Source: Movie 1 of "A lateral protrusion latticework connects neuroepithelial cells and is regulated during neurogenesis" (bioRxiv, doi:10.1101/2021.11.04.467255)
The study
The authors electroporate the neural tube of chick embryos (stage HH10-12) so that only scattered cells carry fluorescent markers. At HH17-18 they cut the spinal cord open, embed it in collagen and film the apical ends (endfeet) of neuroepithelial cells, looking straight onto the surface that faces the fluid-filled lumen. They ask how endfoot membrane and cytoskeleton behave.

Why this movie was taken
It is part of the basic description of the apical-most, lumen-facing membrane in untreated live tissue. Three panels show the same field. Left, green: pm-eGFP, a plasma membrane marker. Middle, magenta: F-tractin-mKate2, a marker of filamentous actin. Right: both merged. The panels carry no channel names; the colours are assigned from the fluorophores. Unlabelled cells around the marked ones appear dark. Each frame is a maximum intensity projection of a deconvolved image stack, one every 8 s; the printed clock (min:s) runs from 00:00 to 10:00. No scale bar is visible in the frames shown.

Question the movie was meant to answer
How does the membrane at the apical surface change shape over minutes, and where is the actin signal relative to it?

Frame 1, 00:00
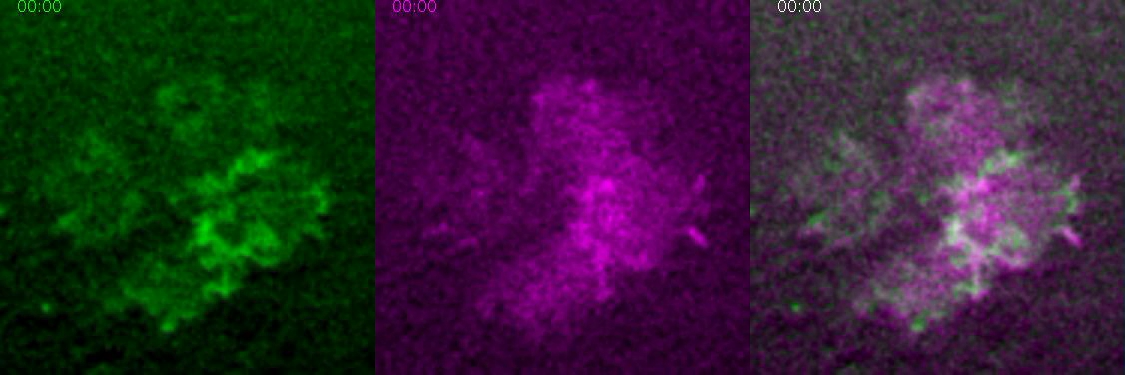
Neuroepithelial cells line the neural tube, each spanning the wall and ending at the lumen in a small endfoot. In chick spinal cord at this stage, adherens junctions aligned with an actin cable ring each endfoot (PMC5653239), while the free membrane inside that belt faces the fluid and usually carries microvilli and a primary cilium. This free surface is often treated as a passive lid. Filming untreated endfeet tests whether it reshapes itself within minutes, and whether F-actin sits where it could drive that.

Here a cluster of perhaps four marked endfeet lies among unlabelled neighbours. Their apical membrane is already far from flat: in the brightest endfoot, pm-eGFP concentrates in crooked ridges around darker hollows, and its border is ragged. These are probably microvilli seen end-on or clustered into ridges, since similar puncta and short ridges lie above N-cadherin junctions in a z-series from the same study; folds are also possible, because a projection hides height. F-tractin is spread more evenly, with denser patches beside and partly overlapping the ridges. It outlines no sharp belt around any endfoot, so the view may lie mostly above the junctions. At the outer edge, a short actin-rich spike reaches toward unlabelled cells with little pm-eGFP, possibly a filopodium or microvillus. One frame cannot show whether any of these structures is growing, retracting or stable.

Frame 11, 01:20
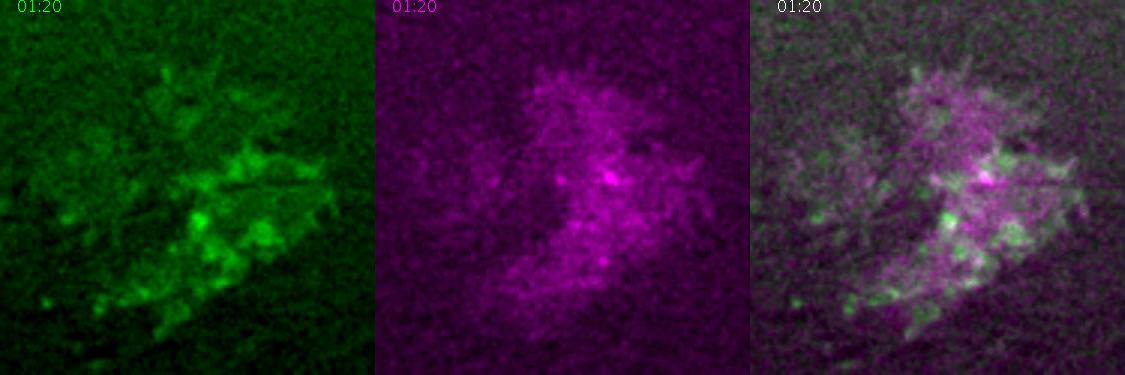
The apical membrane remodels within a minute while the endfeet stay in place, so their free surface is not a static lid. In the brightest endfoot, the curved pm-eGFP ridges persist for about the first half minute, then give way to a few compact bright patches, probably as microvilli or folds bunch together. The lower endfoot's margin pushes out short, ragged processes, and the upper one bears fine projections by 01:20.

Actin turns over at different rates. The outer-edge spike fades within about 30 s, and a straight process at the border between the brightest and lower endfeet, rich in F-tractin and also carrying pm-eGFP, lasts until about 00:48 before it is lost. Both behave like short-lived bundles that disassemble or retract, although tilting could also hide them. A focus near the meeting point of two endfeet instead brightens early and persists, so bleaching alone cannot explain these losses. It may mark a junctional vertex. The most compact membrane patch, on the inner margin of the brightest endfoot, has no matching actin peak until about 01:20, so membrane accumulation and dense F-actin are only partly coupled here.

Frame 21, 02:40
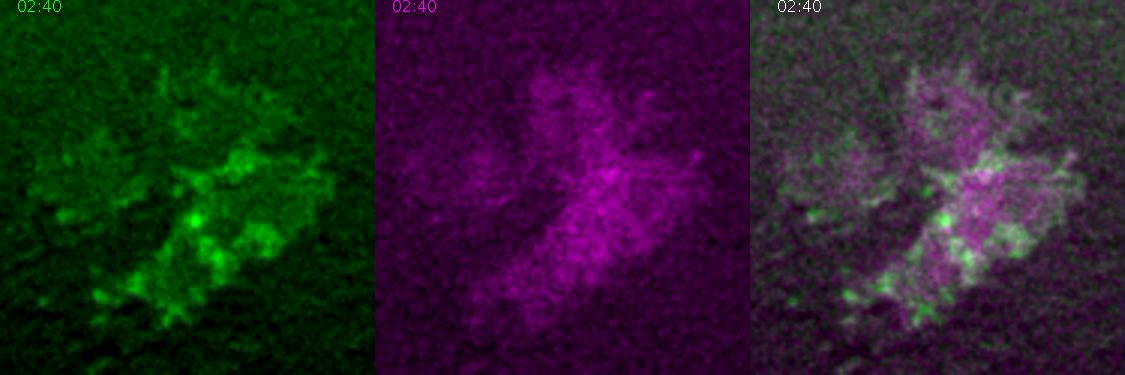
The endfeet keep remodelling on the spot, with F-actin concentrations of very different lifetimes inside the broad apical network. At 01:28–01:36 an F-tractin focus flares on the inner margin of the brightest endfoot, over its brightest pm-eGFP patch. It has largely dispersed by 01:44–01:52, while the membrane patch remains. A second focus brightens among the lower membrane folds around 01:52–02:24, strongest at 02:16 and again over pm-eGFP, then fades. Near the meeting point, a short side projection also carries F-tractin until about 01:44. Membrane patches can therefore coincide briefly with dense actin. Local actin assembly may reshape or stabilise them without being needed continuously, but these frames do not show which comes first.

The focus where two endfeet meet behaves differently: it holds its place and contrast through 02:40, about twice the surrounding F-tractin for most of the time. That is compatible with a junctional vertex, though no junction marker is present to test it. At the outer corner, a small process carrying both markers is seen from about 01:52 to 02:40, so some projections outlast the earlier spike.

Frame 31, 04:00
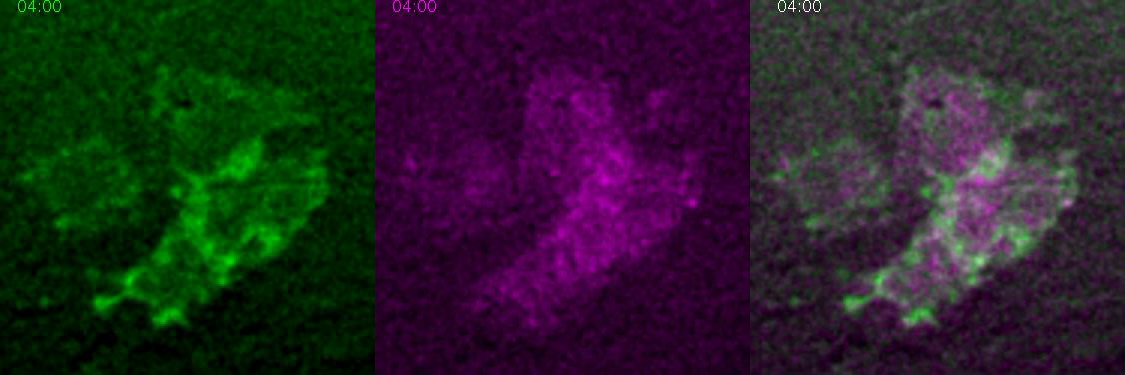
The apical membrane gathers into patches and then spreads back into ridges. The compact pm-eGFP patch on the inner margin of the brightest endfoot, which had lasted over two minutes, weakens and broadens from about 02:56 and by 04:00 has merged into a ridge. Nearby, another patch becomes a cup-shaped fold by 03:44, then part of a network of ridges around hollows. Membrane is probably being redistributed, although changes in height could contribute.

Projections are also remodelled. The upper endfoot's upright process, carrying both markers, is prominent at 03:04–03:20 and then dwindles to a stub. On its other side the same endfoot spreads a smooth, tapering sheet sideways by 03:36–04:00, after a thin projection there carried F-tractin at 03:20–03:28. The sheet itself contains little F-tractin. At the lower tip, a membrane spot that looked separate is joined to the endfoot by a neck at 04:00, suggesting the knobbed end of a thin process.

F-tractin still fills the endfeet broadly. The meeting-point focus stays in place and is strong at 03:36, so it has persisted for more than three minutes; it is weaker from 03:44. A new, compact focus lights up on the outer margin of the brightest endfoot at 04:00.

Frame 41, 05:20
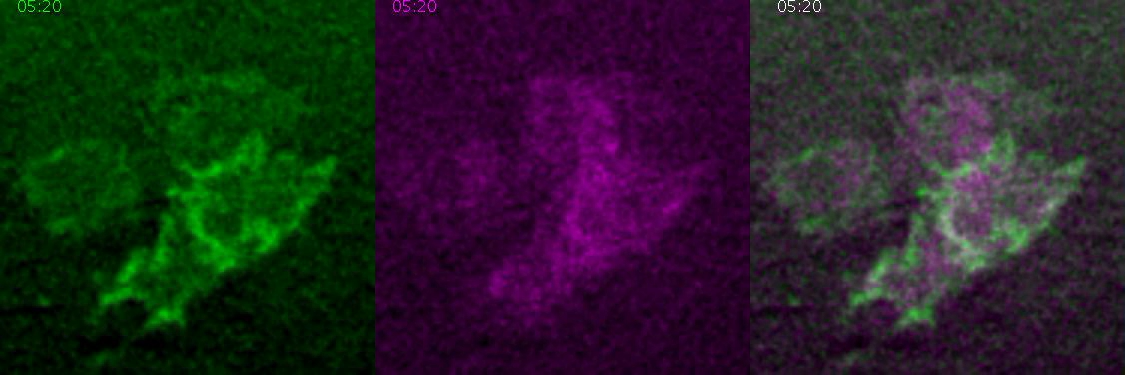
The brightest endfoot gathers its membrane into a more continuous rim. The pm-eGFP ridges on its inner side, a thick and uneven band at 04:00, thin and link up by 04:56–05:04 into a curved ridge around a rounded hollow, still present at 05:20. Because the ridge runs toward the lower endfoot, overlapping membrane at their shared border could contribute. F-tractin overlaps part of it without forming a matching sharp arc, so the coupling again looks partial. The faint fourth endfoot also changes from a patchy surface to a smooth oval rim by 05:20, so gathering at the periphery is not confined to one cell.

The lower endfoot raises a straight projection or fold on its inner side from about 04:24, joined by a second by 04:56. Both last to 05:20, though F-tractin marks neither distinctly.

On the outer margin, the F-tractin focus is strongest at 04:00–04:16, stretches into a bar along the margin by 04:32–04:56 and weakens by 05:12. Meanwhile the neighbouring corner draws out into a point with only faint F-tractin. Dense actin therefore stays on the margin beside the extension rather than filling it. The meeting-point focus loses contrast and merges into the surrounding actin, after lasting more than three minutes.

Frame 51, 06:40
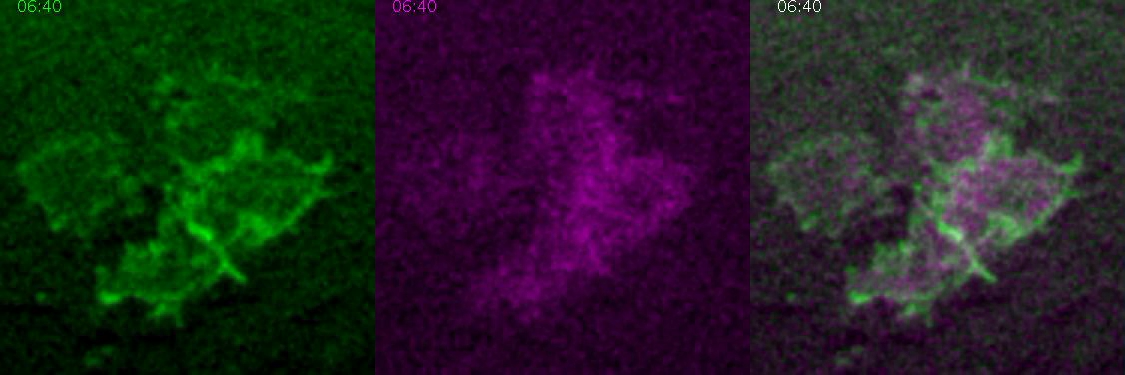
The brightest endfoot's curved rim proves temporary. Near the border with the lower endfoot, it straightens into a short bar by 05:36–05:44 and condenses into a compact pm-eGFP patch by 06:00–06:16. The patch lengthens again at 06:24, and by 06:40 a thin, straight process runs from it past the outer margin, over or between unlabelled neighbours. Gathered membrane may have fed this process, but its appearance within about 16 s also fits an upright projection tipping flat.

An F-tractin focus sits on the patch from about 05:52 to 06:24, strongest at 06:00–06:08, and fades as the process appears; F-tractin is only faint along the process at 06:40. Microvilli of intestinal epithelial cells grow from branched actin foci that appear 1–2 min before detectable core-bundle protein (PMC13200699), so this focus could mark the launching site, though one coincidence cannot show cause.

The lower endfoot meanwhile fills the notch between its tip projections, leaving a more continuous, scalloped edge. The upper one's sideways sheet frays into fine projections, some with F-tractin, and a compact F-tractin focus settles at its far corner from about 05:52. At the outer corner of the brightest endfoot, F-tractin reaches the point only intermittently although membrane persists there.

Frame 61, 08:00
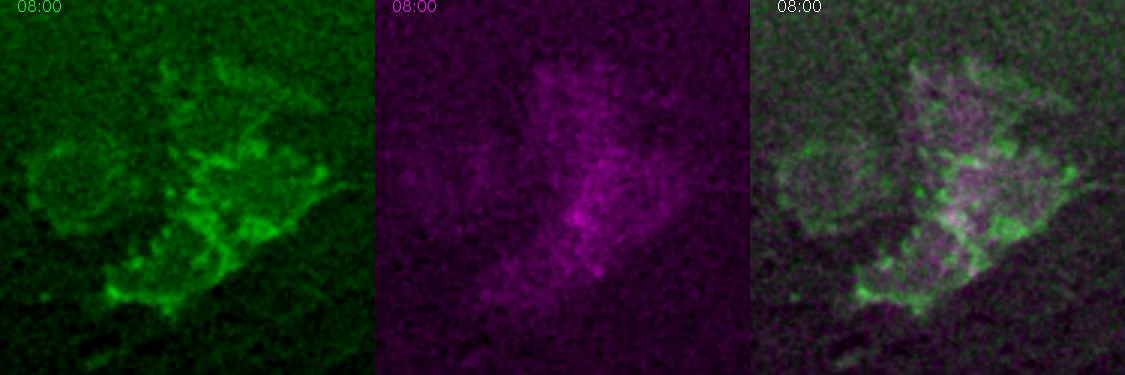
The long process kinks and is withdrawn, leaving a bright ridge at the border between the brightest and lower endfeet. It bends at the outer margin by 06:48, shortens by 07:20 and is a stub by 07:36–07:44. F-tractin, faint along it at 06:40, lines its outer part by 06:48, while it is still fully extended, and stays as it shortens, brightest in the remnant at 07:20–07:28. The process is therefore an actin-containing protrusion whose core becomes visible within about 8 s of full extension. Actin build-up might help retract it, but it precedes the shortening by about half a minute and could equally support the extended process; refocusing could also contribute.

At 07:36 F-tractin lines the border ridge itself and forms a short arc where the brightest endfoot meets the upper one, so actin can match a ridge closely for a frame or two.

The upper endfoot's upright projection, with F-tractin at 07:04–07:20, gives way by 07:36 to a hooked fold that continues into a broad sideways arm. Its far-corner F-tractin focus persists through 07:44. The brightest endfoot's outer corner splits into two thin points by 07:20, and its inner rim breaks into short knobs by 07:44. At 08:00, an F-tractin focus overlaps the inner end of the border ridge, near the former process, and another its outer end.

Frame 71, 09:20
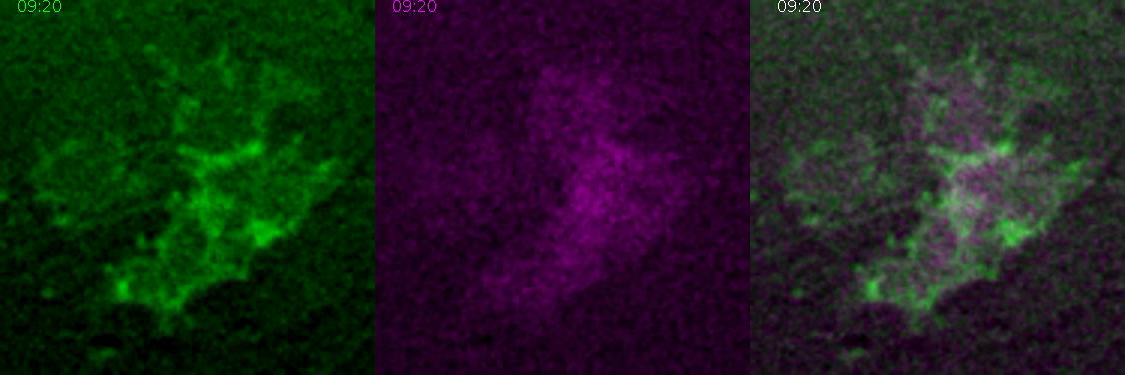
The border between the brightest and lower endfeet reorganises again. Its sharp pm-eGFP ridge curls at the outer end by 08:24 and breaks into patches by 08:40. By 09:20 the membrane has become a broader patch at the inner end, joined to a faint network. Microvilli or folds here are probably collapsing or spreading their membrane over the surface, though loss of height would look similar.

F-tractin shows two behaviours. The focus at the ridge's inner end disperses by 08:24, leaving broader enrichment there at 09:20. The one at the ridge's outer end instead holds from 08:00, peaks at 08:32–08:40 over a membrane patch and is still visible at 08:48. Focus and patch are lost by 08:56, when the lower endfoot's margin juts outward there, an extension still present at 09:20. Dense actin thus precedes this protrusion at the same place. It may have helped reshape the margin, but one sequence does not establish cause.

The brightest endfoot's knobs facing the upper endfoot link into a nearly continuous bar after 09:04, without a matching actin bar. Fine F-actin and membrane patterns overlap here modestly, not ridge for ridge.

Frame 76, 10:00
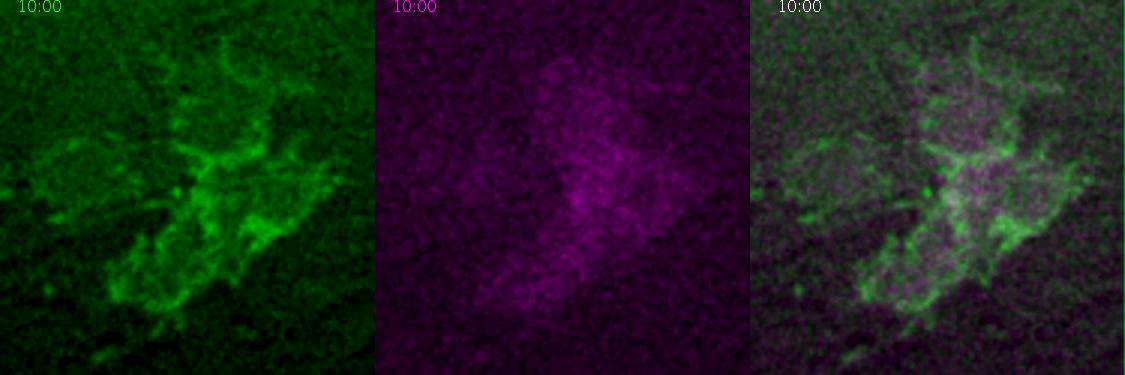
The endfeet keep redistributing membrane along their margins while one border ridge holds. In the lower endfoot, the bright pm-eGFP patch at the tip disperses into a more even rim, and the extension beside the brightest endfoot narrows to a thin spur by 09:36–09:44, still present at 10:00. Short fingers also rise on its inner side. The upper endfoot, which has sent broader arms sideways before, again draws out a long, thin lateral process, clearest at 09:44–10:00, with no distinct F-tractin along it.

The bar between the upper and brightest endfeet has now lasted nearly a minute. It may partly be overlapping membrane at their shared border rather than a free fold.

F-tractin stays concentrated at the inner corner of the brightest endfoot, where the marked cells meet, at more than twice the average for the cluster. No sharp focus marks the spur, though bleaching limits what can be detected. Across ten minutes, the pm-eGFP pattern loses about half its resemblance to itself in little over a minute, over a persistent actin-containing cortex. Actin foci lasting from about 16 s to over three minutes sometimes overlap active sites, but this movie does not establish that they drive the reshaping.

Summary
Neuroepithelial endfeet close the neural tube wall at the lumen. In chick spinal cord, adherens junctions aligned with an actin cable ring them (PMC5653239), leaving the membrane inside free to move. Here roughly four marked endfeet stayed in place for ten minutes while that membrane reorganised: single structures changed within tens of seconds, and the overall pm-eGFP pattern lost half its self-resemblance in little over a minute. In the brightest endfoot, crooked ridges (00:00) became compact patches (from about 00:32; one lasted until about 03:12), then a curved rim (04:56–05:20) and again a patch (06:00–06:16). A long process ran from that patch past the outer margin by 06:40 and was a stub by 07:36–07:44. The border ridge left behind broke up by 08:40. A bar facing the upper endfoot then lasted from about 09:04 to the end. F-actin filled the endfeet throughout, with brief foci (01:28–01:36), foci of about half a minute or more (05:52–06:24, 08:00–08:48), one lasting over three minutes where endfeet meet (to 03:36), and some actin-rich projections. Probably the surface repeatedly builds, clusters and removes microvilli and folds over a persistent cortex.

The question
The movie answers partly. Its first half is clear: the apical membrane forms and loses ridges, patches, rims and thin processes (compare 00:00, 02:40, 05:20, 08:00 and 10:00; process at 06:40–07:44). Whether these are microvilli, free folds or overlapping borders is uncertain, because projection removes height; the study's legend calls this movie microvilli formation.

F-actin lies broadly across the endfeet, outlines no sharp belt, and matches the fine membrane pattern modestly: correlation is about 0.25 in the same frame but near zero between frames five minutes apart. Foci sit on membrane patches at 01:28–01:36, 05:52–06:24 and 08:32–08:40, and F-tractin lines the process from 06:48 and the border ridge at 07:36. The rim at 05:20 and the bar at 10:00 lack sharp actin counterparts. F-tractin fell by about half, while pm-eGFP did not, so bleaching could hide thin bundles late on. At 8 s per frame neither marker clearly leads. Whether actin drives the reshaping remains unanswered.

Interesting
1. A process crosses beyond its own endfoot (06:40), and the upper endfoot repeatedly sends arms sideways (03:36–04:00, 07:36, 10:00). They could sense or signal to neighbours, lie beneath the junctions like this study's sub-apical protrusions, or be projections tipping over. The extension is fairly certain, contact and depth are not. Label neighbours and junctions in other colours, image faster in 3D and look for contact and calcium responses.

2. Dense actin precedes two local protrusions: the focus at 05:52–06:24 before the long process, and the one at 08:00–08:48 before the lower margin juts out. Branched actin foci mark future microvilli in intestinal epithelial cells (PMC13200699). Confidence is low: two events, and long-lived foci elsewhere gave no such process. Later, F-tractin lines the process from 06:48, before it shortens, so a role in withdrawal is not required. Measure actin against length in many processes, then acutely inhibit Arp2/3, formins or myosin II.

3. Ridges and processes recur where marked endfeet meet: a straight actin-rich process at 00:00–00:48, the long process at 06:40 on the same border, and ridges at 08:00 and 10:00. Borders may be preferred sites, or two marked membranes may simply overlap there. Recurrence is moderately certain, its cause is not. Mark adjacent cells in different colours with a junction marker, and compare marked–unmarked borders.

